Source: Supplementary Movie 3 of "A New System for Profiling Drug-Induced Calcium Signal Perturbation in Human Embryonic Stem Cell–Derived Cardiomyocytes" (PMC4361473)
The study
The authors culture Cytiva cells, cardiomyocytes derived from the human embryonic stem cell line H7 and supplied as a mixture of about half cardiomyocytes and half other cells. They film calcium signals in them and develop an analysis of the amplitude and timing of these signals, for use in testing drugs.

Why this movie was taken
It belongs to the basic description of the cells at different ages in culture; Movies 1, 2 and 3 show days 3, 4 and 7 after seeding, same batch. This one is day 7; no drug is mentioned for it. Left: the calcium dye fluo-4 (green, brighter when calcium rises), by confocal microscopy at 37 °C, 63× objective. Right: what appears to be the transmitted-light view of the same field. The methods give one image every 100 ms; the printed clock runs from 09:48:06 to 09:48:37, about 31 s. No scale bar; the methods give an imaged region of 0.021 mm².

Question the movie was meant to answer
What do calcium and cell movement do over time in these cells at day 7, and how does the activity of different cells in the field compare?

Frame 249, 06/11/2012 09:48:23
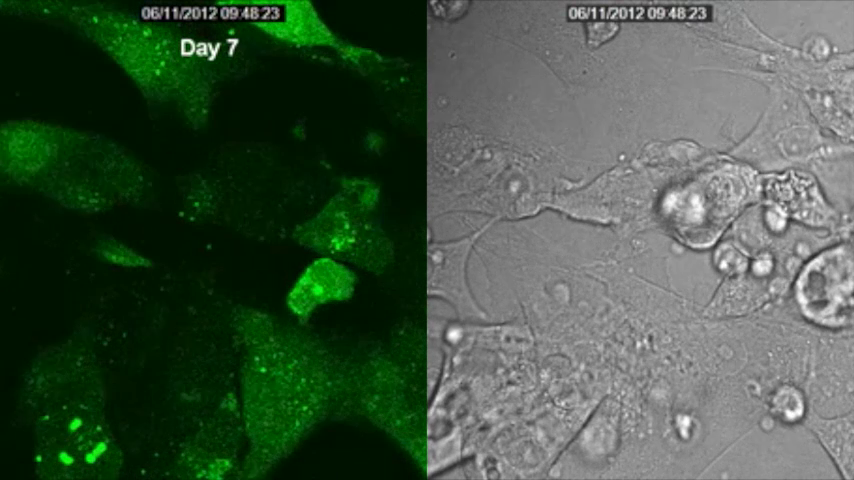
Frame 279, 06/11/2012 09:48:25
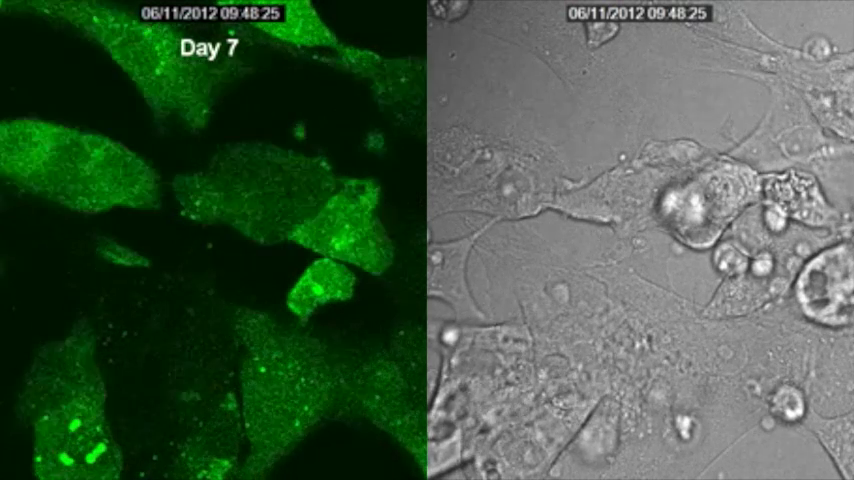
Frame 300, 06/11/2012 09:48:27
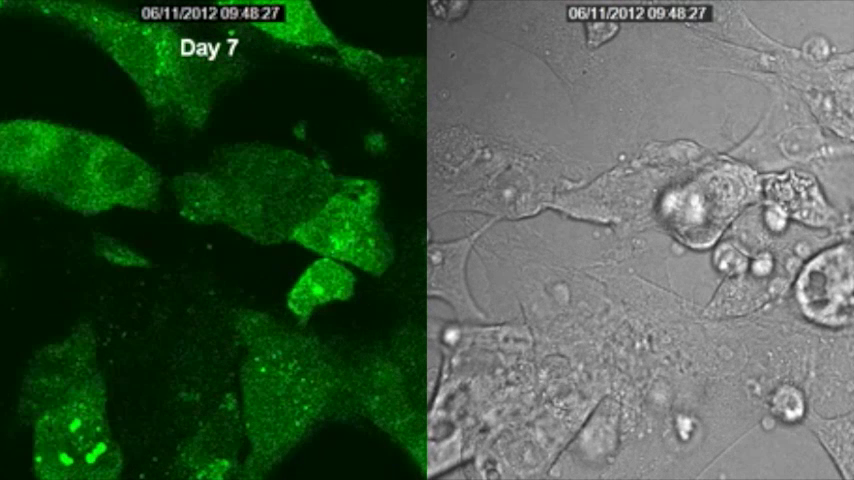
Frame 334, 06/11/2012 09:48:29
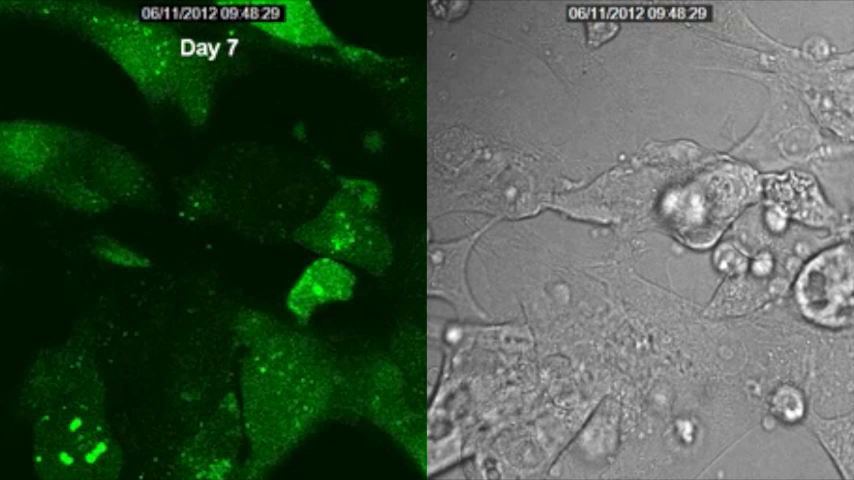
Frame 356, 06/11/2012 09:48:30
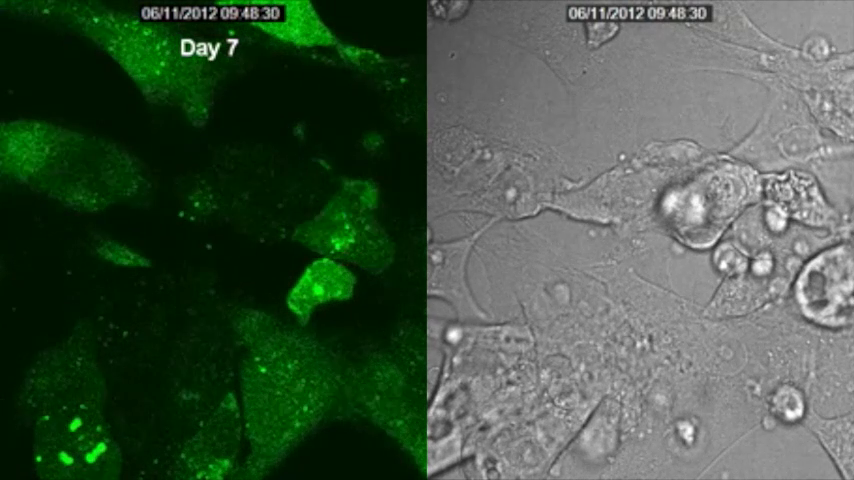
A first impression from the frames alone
A recurring local calcium release site fires before some whole-group beats. My frame-by-frame notes record a rounded area of the middle cell brightening alone about 0.1-0.2 s before the beats near 09:48:25 and 09:48:35, at nearly the same site, with a fainter event in the last rest. Spontaneous release through ryanodine receptors is the likely source. In sinoatrial cells, such releases drive sodium-calcium exchange and hasten the next action potential. Whether this cell helps pace the group is inference, because most beats show no visible event and image sampling is coarse. The background does not mention local release.

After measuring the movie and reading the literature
Local calcium puffs between beats, not shown pacing
In two of the four beating heart cells checked, a patch inside the cell sometimes lights up with calcium late in the pause between shared beats, repeatedly at one spot, but this 31-second film cannot show that it makes the next beat come earlier.

What cannot be settled comes first. Naming the release channel needs blockers, and showing that these events pace the group needs voltage recording and many more beats. The only pacing test this film allows, whether intervals containing an event are shorter, was not significant and has low power.

Heart cells in this field beat together about every 1.45 s. The first reader saw part of the middle cell brighten alone before some beats. That is real. After removing duplicated frames and comparing each late-rest image with the same moment around neighbouring beats, a patch at the upper centre of the middle cell rises by about 45-85% at f277, f424 and f442, always within a few pixels of one place. The reader misplaced it: near the lower edge there is only a different, single event, f340.

The left cell has its own recurring site (f229, f339, f382) beside a round area that fills late during beats and is probably its nucleus (inference). In all, 7 strong events occur in 2 of 4 beating cells and 6 of 21 rests. With local background removed there are no matching darkenings, and nothing appears 6-9 images before a beat. Transmitted light shows no focus jump. A tempting event in the right cell, f234, is the beat itself caught part-way through the row scan.

Spontaneous store release is the likeliest cause. Repeated sparks are published for human iPSC-derived heart cells and sparks for this H7 line. Ryanodine receptors are inferred, not tested.

On pacing, intervals with strong events differ from the rest by -0.17 image (6 against 14, p 0.26). All splits lean towards shortening, and the late intervals are more variable, but two of the six event intervals are long, leads range from about 20 to 370 ms, and 15 of 21 beats have no strong event before them. A 30 ms shortening would be detected only 56% of the time, so a small influence is unsupported rather than excluded.

Strong events fall only in the second half, but weak ones occur in two early rests, one of them at the left site, so I do not claim an increase. Neither other movie shows a repeated site: day 4 has one clear event, day 3 none.

The source paper's text and its calcium traces treat each cell as a whole and do not mention local events. This is a new sighting of a known behaviour.

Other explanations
1. Part-image capture of the normal beat by the row scan: shown for f234. For the 7 kept events later-scanned rows of the same cell stay dark. 3%.
2. Focus or movement of bright vesicles: moving bright spots exist in the right cell and at the middle cell's left tip, but the kept events are diffuse patches elsewhere, transmitted light is unchanged and detections are one-signed. 5%.
3. IP3-receptor release around the nucleus, alone or in part: the left site borders the round area that fills late in beats, and IP3 receptors lie round the nucleus in such cells, but so does RyR2. 20%; untested.
4. Laser or dye stress raising release: fits the later excess of strong events, but weak early events (2 of 10 rests) weaken that trend. As a contributor, 25%; untested, and no supporting paper was found.
5. A pacing calcium clock: 10%; differences have the right sign but none is significant, and power is low.

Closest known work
NEAREST: PMC3567046 (passages read): spontaneous sparks in human iPSC-derived cardiomyocytes, repeating at the same site, even during spontaneous transients. Same: repeated local release at fixed sites, confocal imaging. Differs: sparks there are about 2.3 um and 32 ms; here patches of about 10 um, late in the rest of a coupled beating group. What is left as new: only that size and setting, in 2 cells of one film.

Others:
- PMC2671137 (passages read): spontaneous sparks in cardiomyocytes from the same H7 line, at 25 C.
- PMC13466060 (passages read): states that local releases couple the calcium and membrane clocks in iPSC-derived cardiomyocytes, citing an earlier paper that I did not open; it already holds the pacing idea.
- PMC5612473 (passages read): late-rest local releases in guinea-pig sinoatrial cells, 5-7 um, with average release time tied to cycle length across cells. Here no interval link is shown.
- PMC3069979 (passages read): perinuclear RyR2 and IP3-receptor staining.
- PMC10607246 (passages read): sparks in normal and RyR2-mutant iPSC-derived cardiomyocytes.

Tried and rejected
- First blob detector: too many detections from decay differences and bright spots; replaced by same-phase comparison.
- Detector without local background removal: negatives in the left, top and right cells (15, 10, 4), so only events surviving local removal in a check (three per recurring site, plus f340) are counted as strong.
- Template beat timing replaced by a joint row-scan onset fit, standard error about 0.05 image; neither gives significant shortening (p 0.24 and 0.28).
- Right-cell f234 event rejected as scan-captured onset; detections of both signs in the bottom-left cell dropped for the same reason.
- Weaker site response at the next beat: middle site -1.9, +0.9, -0.3 SD; left site -3.8, -1.2, -1.1, the -3.8 being extrapolated; f340 site -1.7. Not claimed.
- 'Increase with imaging time' withdrawn as a claim after a weak early event at the left site was found.
- Literature search for light-induced sparks: nothing usable.

